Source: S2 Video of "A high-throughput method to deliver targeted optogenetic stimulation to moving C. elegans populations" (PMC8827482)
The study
The authors built an instrument that tracks many crawling adult C. elegans on agar and projects red light onto chosen body regions in real time. They use it to study behavioural responses to activating the gentle touch neurons.

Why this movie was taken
It is the control condition. The worms (strain AML470, day 2 adults) express the red-light-gated channel Chrimson in the six gentle touch neurons (mec-4 promoter). The instrument does all the processing to target head and tail for 1 s, but at 0 uW/mm2, so no stimulating light is delivered. The 20 numbered tiles are 20 randomly selected events; the yellow square (tile 10) marks the paper's example trace. Worms are grey (infrared dark-field); green line, computed centerline; green dot, head; light blue, targeted regions (0.5 mm circles). Each tile is centred on its worm, so a worm can travel without leaving its tile. The red clock runs from -8.000 to 08.033, apparently seconds relative to targeting onset (30 frames per s). No scale bar.

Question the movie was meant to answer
How do the worms move before, during and after the targeting period when no light is delivered?

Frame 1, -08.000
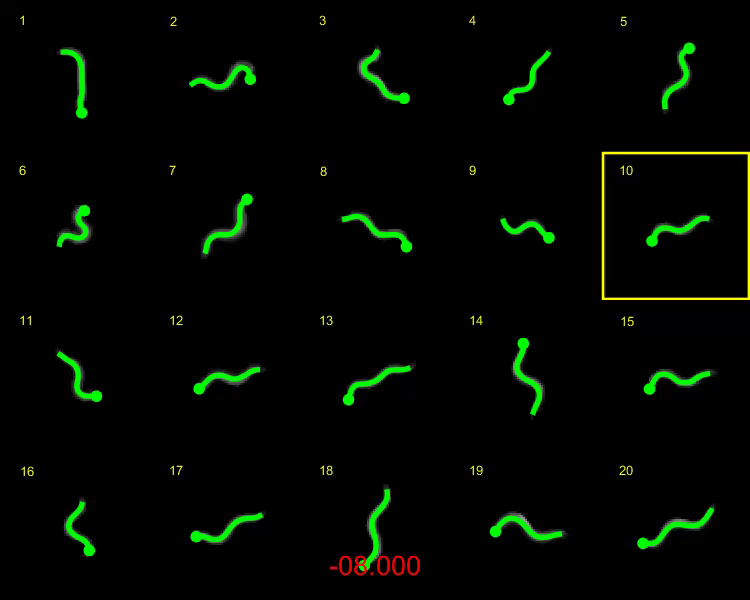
Each tile holds an adult worm whose motor circuit bends the body dorsoventrally. From other work, ventral cord motor neurons contract muscle on one side while relaxing the other, and proprioceptive coupling carries each bend along the body. Waves running head to tail drive the worm forward, and the opposite direction drives it backward. Interneurons including AVB and PVC favour forward crawling, while AVA, AVD and AVE favour reversal.

The six gentle touch neurons feed this switch: ALML, ALMR and AVM sense the anterior body, PLML and PLMR the posterior, and PVM contributes little to touch behaviour on its own. Anterior activation typically triggers reversal, posterior activation forward acceleration. Chrimson lets red light depolarise these cells without touch, but here no stimulating light will arrive, so the movie tests what the worms do spontaneously.

Eight seconds before targeting, no targeted regions are marked. Most worms hold the shallow S-shaped posture of a crawling animal, including the example worm in tile 10. Worm 6 is more tightly bent, perhaps turning, and worm 1 is nearly straight apart from a hooked tail. The varied postures suggest that the animals are at different phases of their bending cycles, but one frame cannot reveal direction or speed.

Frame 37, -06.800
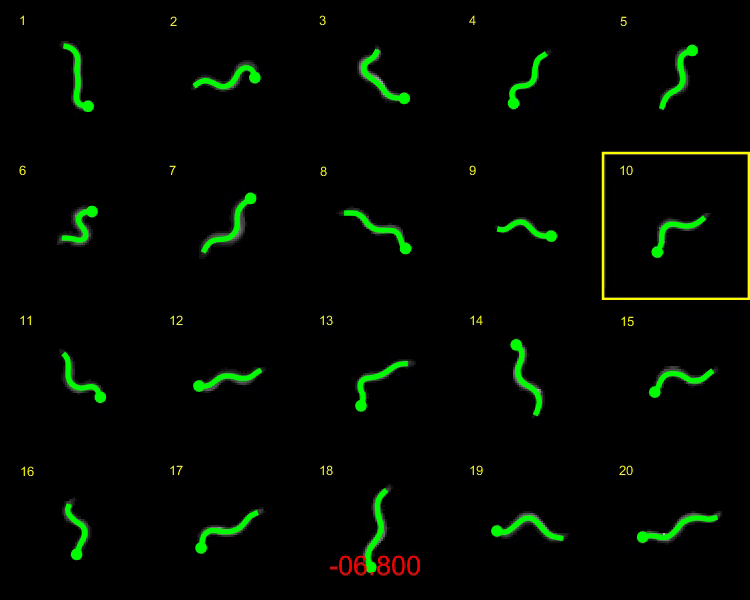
Forward crawling dominates this baseline: in most worms the motor circuit starts a bend at the head and passes it toward the tail. In worms 9, 11, 12, 16, 17, 18, 19 and 20, existing bends move tailward over 1.2 s as the head bends the other way behind its marker. Worm 16's waves advance by about a third of an undulation cycle, near 0.3 Hz. Head-to-tail propagation fits B-type motor neurons, biased by AVB, being recruited in sequence as each segment senses the bend ahead of it.

Head bending also varies in depth. Worms 10 and 13 curl the anterior sharply, which may be steering rather than a response to anything.

Not every worm is advancing. Worm 3 does not change posture and is probably pausing, while worm 14 mainly swings its head. In worm 2 the bends slip about 5% of body length toward the head, which suggests very slow backing, perhaps with weak drive to the A-type motor neurons. Worm 6 stays tightly bent, so whether it is turning remains unresolved. No worm makes a full reversal, and no regions are targeted yet, so these differences are spontaneous.

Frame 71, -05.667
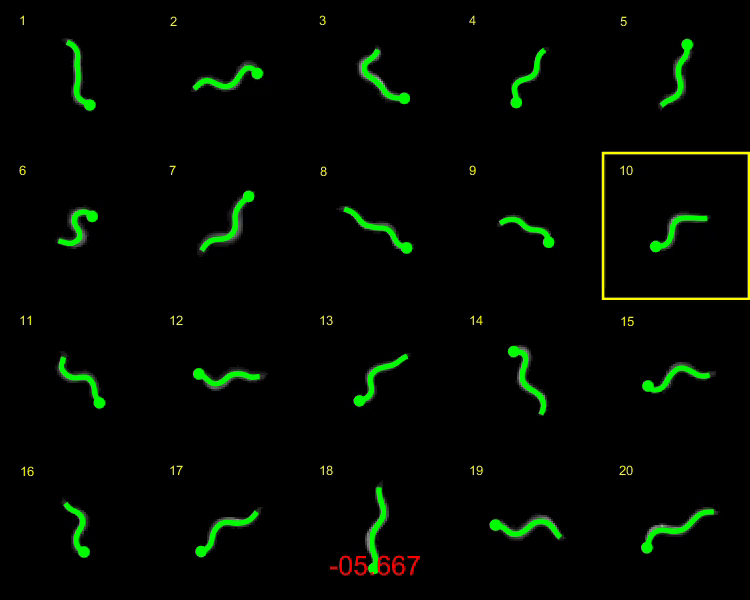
Forward crawling continues, and the sharp head bends noted earlier now look like ordinary undulation. In worms 10 and 13 the deep anterior bend has travelled tailward while the head swings the other way. That weakens my steering suggestion: the head motor circuit was probably just at an extreme of its swing. Worm 15 does the same, and worm 5's bends also shift tailward, adding it to the forward crawlers. Worm 20's head reverses its bend while older bends move back.

Wave speed differs between animals. Worms 12, 16, 18 and 19 pass bends along steadily. Worm 6's deep bends creep tailward without the body closing into a loop, which favours slow forward movement over a sharp turn. Worm 14 gradually curls its head over a nearly fixed trunk posture. Worm 3 stays almost still, and worms 1, 2 and 7 change little, so forward drive is probably low in them.

No reversal is evident, and targeting has not begun.

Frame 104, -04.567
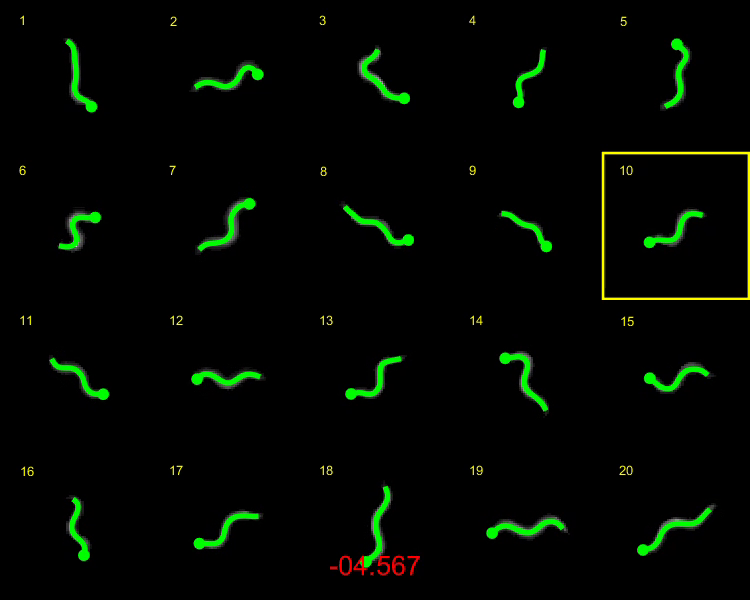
The forward-crawling state persists, and some animals I had called low-drive are advancing slowly. Worm 14 is the clearest: its deep anterior bend shifts tailward, the bend behind it follows, and the hooked tail straightens. My "nearly fixed trunk" therefore no longer holds, and this is probably a slow wave passed segment to segment. Worm 1's anterior bend also creeps back, and worm 7 deepens a new bend behind its head, though only slightly. Worm 3 remains still and worm 2 almost so.

The steady crawlers give a rough tempo. Worms 12, 16 and 19 advance by about a quarter to a third of a cycle in 1.1 s, or roughly 0.2–0.3 Hz. Worm 8 swings its head into a fresh bend, while worms 4 and 10 pass older bends tailward. Such differences in pace probably reflect varying premotor drive to the B-type motor neurons.

No worm reverses, and targeting has not begun.

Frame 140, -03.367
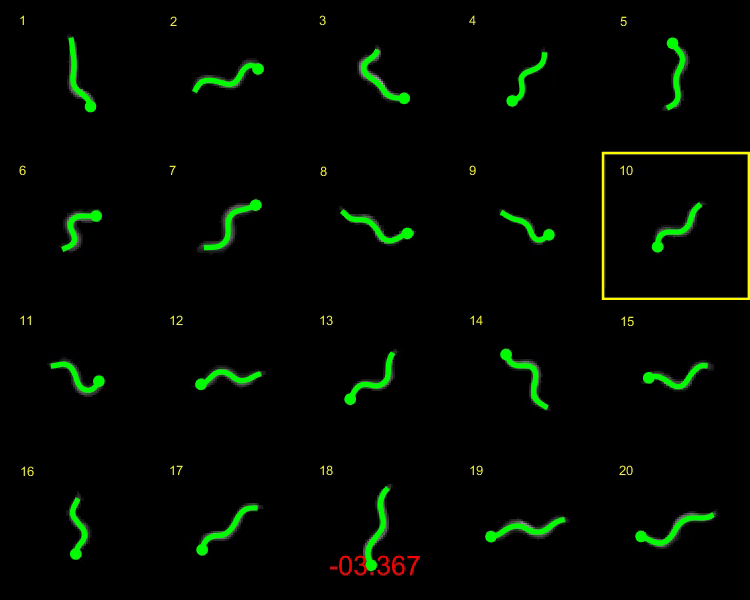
Forward crawling persists, and each worm keeps its own tempo without any stimulus. Worm 14 now advances more plainly than before: its head swings out of the deep curl as the older bends pass into the posterior body. The same head-to-tail sequence runs in worms 10, 13 and 17, where the head begins an opposite bend. Worms 9 and 11 curl the head back into a deep new bend, probably another extreme of the head oscillator, as seen earlier in worms 10 and 13.

The steady crawlers differ from one another more than each changes with time. Worms 16 and 18 advance by about 0.35–0.4 of a cycle in 1.2 s, while worm 19 covers only about a quarter, the same slow rhythm as before. This could reflect animal-to-animal differences in AVB or B-type motor neuron activity, which the movie does not report.

Worms 1 and 7 creep forward. Worm 2's bends slip a few per cent of body length toward the head as its tail bend deepens, so it is probably still backing very slowly, and worm 3 is still. No worm makes a full reversal, and no regions are targeted.

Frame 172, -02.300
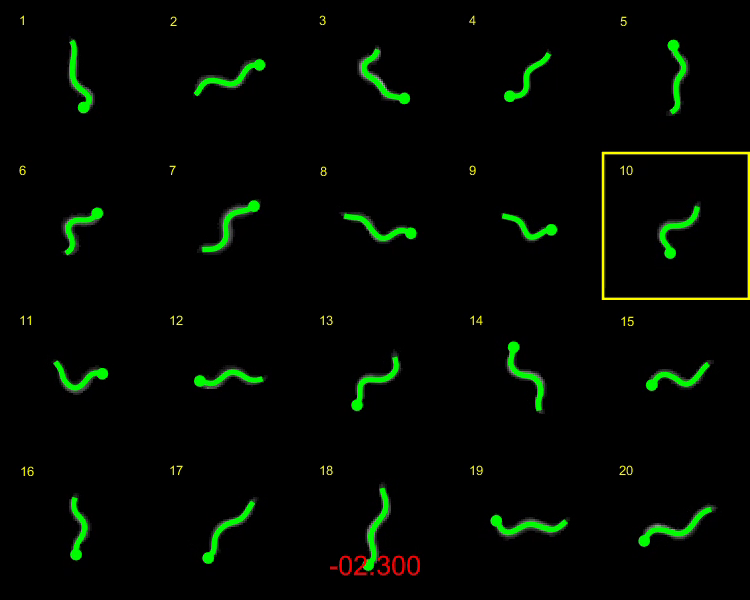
Forward locomotion continues at a steady tempo in most crawlers, but worm 16 has slowed with no stimulus. It had been covering about a third of a cycle in this time and now shifts its mid-body bend by only about a sixth. Because bends keep travelling head to tail, this is slower wave generation, not a switch to reversal. Probably premotor drive to its B-type motor neurons has dipped, although changes in proprioceptive feedback or body-wall muscle output could also contribute. Worms 12 and 18 hold their pace, at about 0.25 and 0.4 of a cycle in 1.07 s, so the dip belongs to one animal.

Worms 9, 11, 15, 19 and 20 start a new bend behind the head as older bends move back. Worm 10 swings its head under into a deep anterior bend, and worm 1 curls its head late in the interval. In both, the trunk still advances its bends, so these are probably head-oscillator extremes.

Worm 14 keeps advancing slowly, worm 7 barely changes and worm 3 stays still. Worm 2's bends drift another few per cent of body length toward the head, so its slow backing continues. No worm makes a full reversal, and targeting has not begun.

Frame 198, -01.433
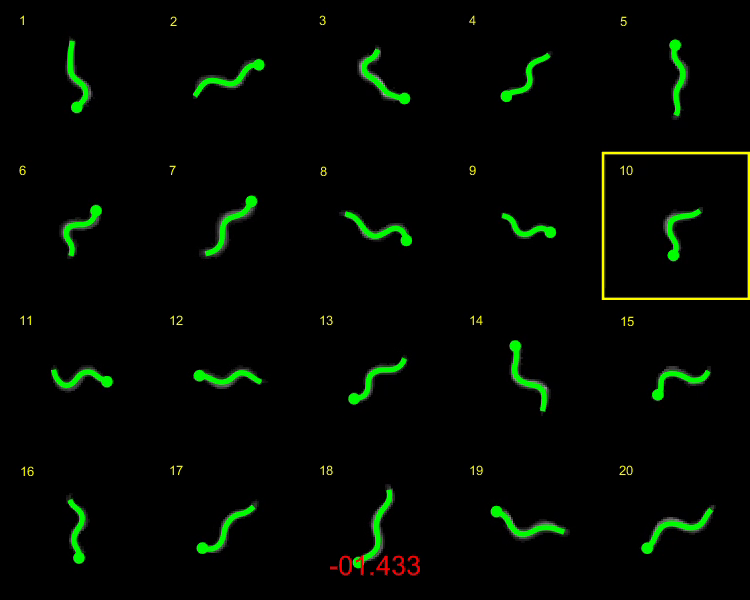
The motor circuits still favour forward crawling in the last seconds before targeting, and slow animals continue to feed new bends into the body from the head. Worm 7, which had barely changed, swings its head into a fresh bend while its older bends creep tailward, so its forward drive was low rather than absent.

In worm 10, the deep anterior bend moves into the mid-body as the head turns the opposite way. The curl is therefore part of the forward wave, but the body axis has also turned by roughly 10° even when averaged over a cycle, so the same deep bend may steer the animal. Worm 1's bend also moves back slightly. In worm 16 a bend follows the newly turned head, so its earlier slowdown was not a stop.

Worms 12, 18 and 19 advance by about a quarter cycle in 0.87 s, near 0.3 Hz, probably reflecting moderate drive to B-type motor neurons. Worms 2 and 3 remain still. No worm reverses, and the animals bend out of phase, so a shared response at targeting onset would stand out.

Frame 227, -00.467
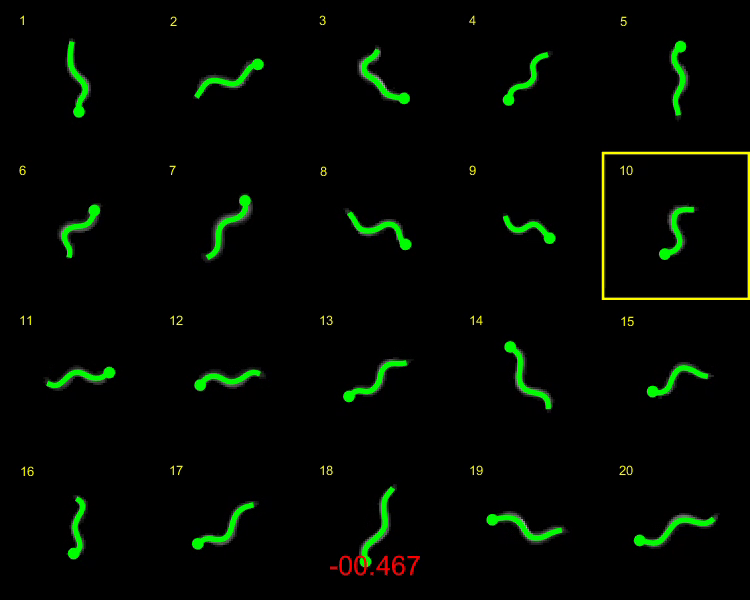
Forward crawling remains the dominant state half a second before targeting, and most animals are well into a new half-wave. In worms 4, 5, 12, 13, 16, 17, 19 and 20, a fresh bend forms behind the head while older bends move tailward. Worms 12 and 16 advance by about a quarter cycle in 0.97 s. Worm 16's new anterior bend confirms that its motor circuit kept running through the earlier slowdown. Worms 14 and 15 swing the head away from the previous bend as that bend passes into the trunk, and worm 10 follows the same sequence.

Worms 1, 6 and 7 creep forward, while worms 2 and 3 stay nearly motionless, so forward drive is probably low in these two. No animal clearly reverses, which suggests that the AVA-dominated backward state is rarely entered without a stimulus here. The still worms matter as well: an anterior touch response would set them moving backward, and a posterior one would start them forward. No regions are targeted yet.

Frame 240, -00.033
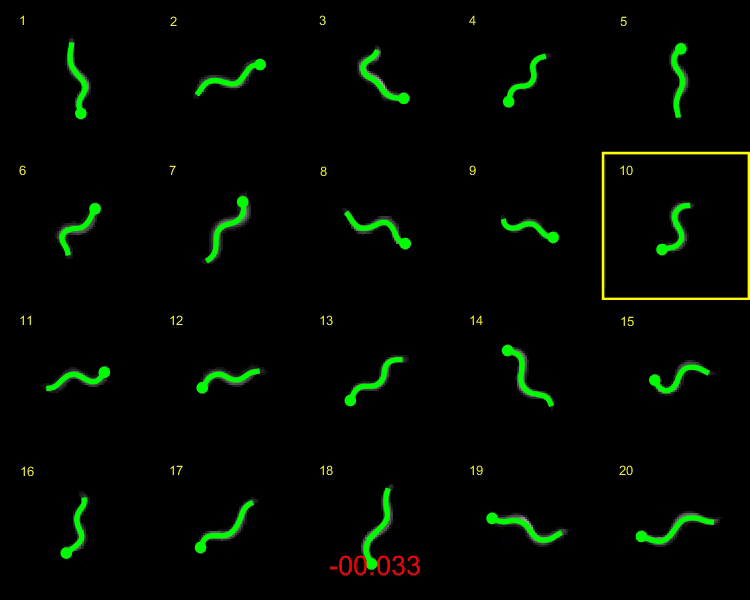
On the eve of targeting, the motor circuits are still generating forward waves, so this is the state any light-evoked response would have to interrupt. In worms 8, 9, 11, 12, 19 and 20, existing bends slip a short way tailward in 0.43 s, a modest fraction of a cycle that fits the slow tempo estimated earlier.

The head moves most, as expected if it starts each wave. Worm 15 curls its head progressively into a deep bend, worm 11 swings its head to the opposite side, and worms 16 and 18 deepen the bend behind the head. Trunk bends keep passing back in these animals, so the deep head curls are probably oscillator extremes rather than withdrawal from a stimulus.

The example worm in tile 10 also passes its anterior bend toward mid-body. Worm 14 continues its slow advance, and worms 2 and 3 stay nearly still. Worm 7 picks up speed, its waves moving tailward at about 0.12 body lengths per second, roughly twice its earlier average. This comes before any targeting, so it is spontaneous, probably a rise in forward premotor drive. No worm reverses, and no targeted regions are marked.

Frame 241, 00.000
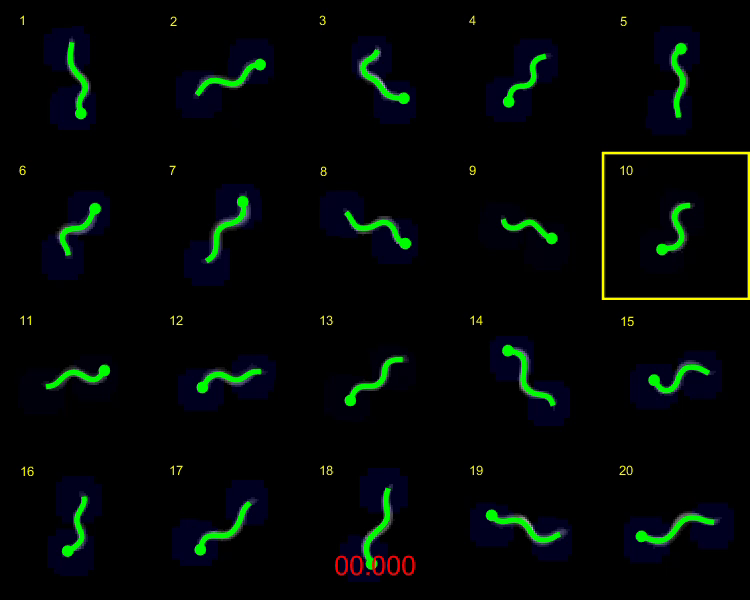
The mock stimulus begins, and the motor circuits carry on unchanged. Targeted regions now cover the head and tail, but at zero intensity Chrimson should stay closed, so the touch neurons receive no light-driven depolarisation. The regions are barely visible around worms 9, 10, 11 and 13, which cannot mean a weaker dose because no worm receives any.

From known anatomy, the head region should cover the anterior processes of ALM and AVM, and the tail region the PLM cell bodies. Real light would therefore drive the reversal and forward pathways together, making the outcome a competition between them.

All the worms keep essentially the same posture, and the slight shifts in worms 9, 16 and 19 are too small to interpret. At about 0.3 Hz, 33 ms is only 1% of an undulation cycle, and it is also too short for a touch response to become visible. This frame therefore sets the starting posture; the coming second is the real test.

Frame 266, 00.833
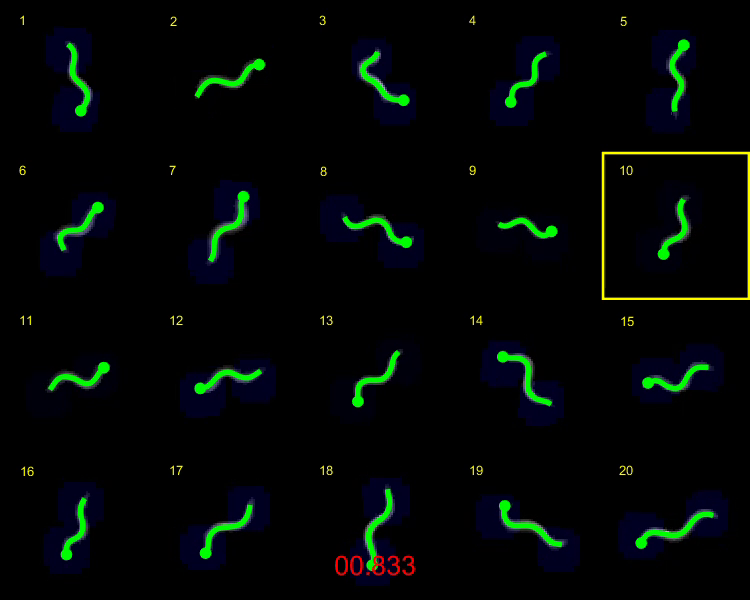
The forward circuit runs through almost all of the mock stimulus uninterrupted in most worms, as expected with Chrimson unlit. In worms 10 and 15 the deep head curl passes into the mid-body as the head straightens and swings the other way, so the curls belong to the forward wave. Bends also move tailward in worms 8, 9, 11, 12, 18, 19 and 20, while worm 19's head curls afresh. Several animals cover about a quarter cycle in 0.83 s, matching the earlier 0.3 Hz.

Worm 1 is the exception. Starting at about 00.000, its bends shift toward the head by roughly a tenth of body length while a new bend forms at the tail, the sequence of a brief, slow reversal. Probably AVA has recruited A-type motor neurons. It coincides with targeting, but no light is delivered and none of the other 19 worms does it, so a spontaneous reversal is the likeliest reading.

Worms 2 and 3 stay still, so their quiescence is not broken either. Worm 2's targeted regions have vanished early, but with zero light this changes nothing for its touch neurons. There is no shared change of state across the animals.

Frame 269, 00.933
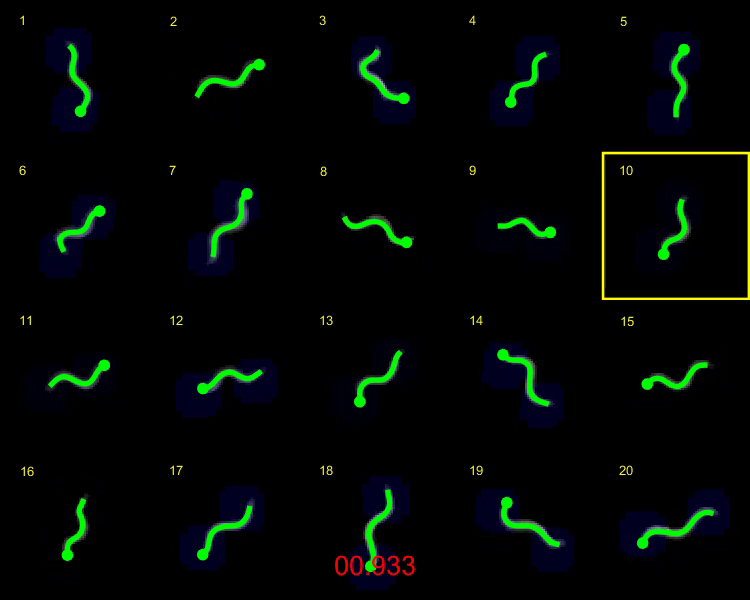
The forward-crawling state simply continues as the mock stimulus nears its end. At about 0.3 Hz, 0.1 s is only 3% of an undulation cycle, so the near-identical postures are what ongoing slow waves should produce. The small shifts in worms 5, 11 and 19, and the slight tilt of worm 14's head, are too brief to assign a direction. Worm 1 holds its posture, with its bends no longer moving headward, so its short reversal has paused.

What matters more is the time elapsed. In the study's companion movie with the head lit, most worms begin to reverse about 0.3 s after onset, so an evoked response should have appeared by now. Only worm 1 has moved backward, and no shared reversal or acceleration has emerged. That fits touch neurons left unexcited by the mock stimulus.

Targeting has now also ended in worms 8, 15 and 16, slightly ahead of most others. With no light to withdraw, Chrimson has no current to shut off, and these worms show no abrupt change.

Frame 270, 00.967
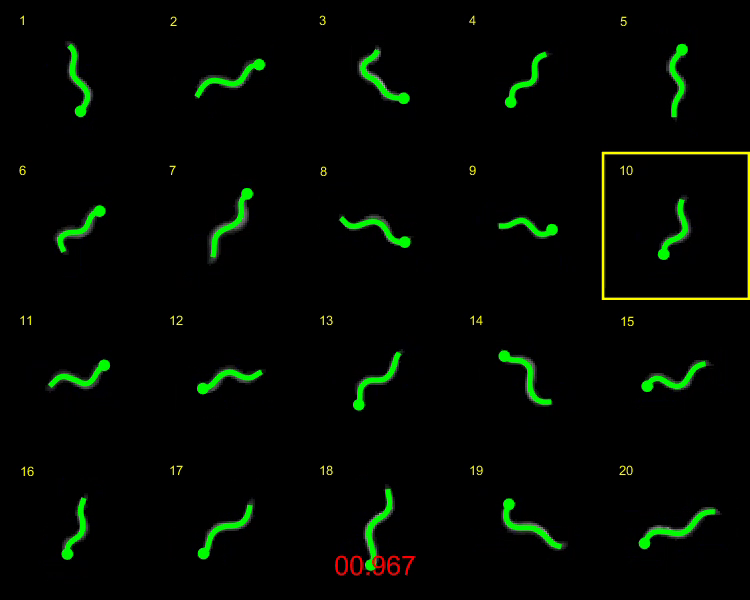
The mock stimulus is now over for every worm, and the motor circuits pass through its end without a visible change of state. The head and tail regions have gone from all the remaining animals, yet each keeps almost the posture it had 33 ms earlier. The slight shifts in worms 8, 14, 19 and 20 are too small to tell a travelling bend from centerline jitter. At roughly 0.3 Hz, this interval is only 1% of a cycle, so it cannot show a response to the end of targeting.

After real illumination, Chrimson would close and the touch neurons would repolarise, although a reversal already under way could outlast the light because the downstream interneurons sustain it. Here there should be no light-driven current to withdraw. The next few seconds therefore test for delayed changes and whether worm 1, which had briefly backed up, goes on reversing or returns to forward crawling. Worms 2 and 3 remain still.

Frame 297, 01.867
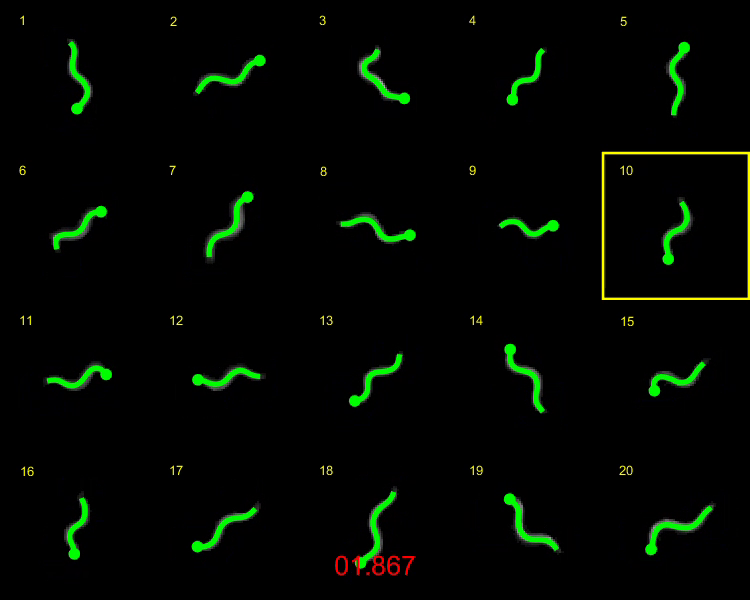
The motor circuits keep generating forward waves through the 0.9 s after the mock stimulus, with no delayed response or rebound. In worms 8, 9, 10, 11, 12, 16, 18 and 19, established bends move tailward, several by about a quarter cycle, so the tempo stays near the earlier 0.3 Hz.

Worm 14 shows the forward sequence clearly: its head swings progressively out of the previous curl, a new bend forms behind it, and the older bends move back as the hooked tail straightens. Probably B-type motor neurons are still recruiting the body-wall muscles segment by segment. Worm 15 curls its head again while its trunk wave advances. Worm 7 adds a bend behind its head and keeps the quicker pace, near 0.2 Hz, that it reached just before targeting.

Worm 1 mainly curls its head while its trunk bends hover in place, then start to slip tailward late in the interval. Its reversal was therefore brief, and the forward circuit is probably regaining control. Worms 2 and 3 remain nearly still. No other animal reverses, as expected if the touch neurons received no light-driven input.

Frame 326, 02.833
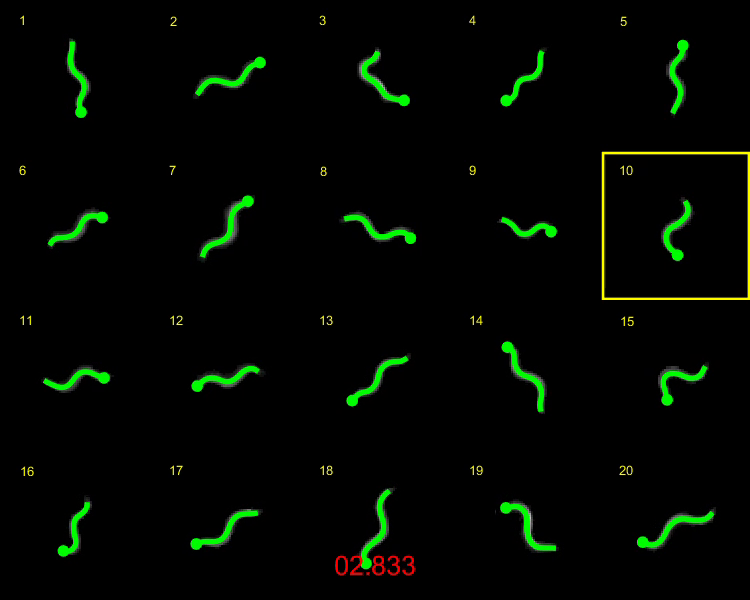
The forward circuit keeps cycling through the second second after the mock stimulus, at about the tempo it had before it. In worms 8, 9, 11, 12, 18 and 20 a fresh bend forms behind the head while older bends move tailward by roughly a quarter cycle in 0.97 s, near 0.25 Hz. Worms 6, 7, 13 and 14 advance in the same direction, and worm 6's hooked tail straightens as its waves pass back.

Worm 1's head uncurls and its trunk bends shift tailward by about 5–8% of body length, undoing part of its backward wave. It is creeping forward again, so the reversal during targeting was a short interruption of forward crawling.

Worms 10, 15 and 19 curl the head progressively deeper. Worm 15's curl is the strongest and could become a steering turn, because its trunk bends still move tailward and the body would follow the curved head.

Worms 2 and 3 stay nearly still. No animal reverses, so no delayed response has appeared, as expected for touch neurons given no light.

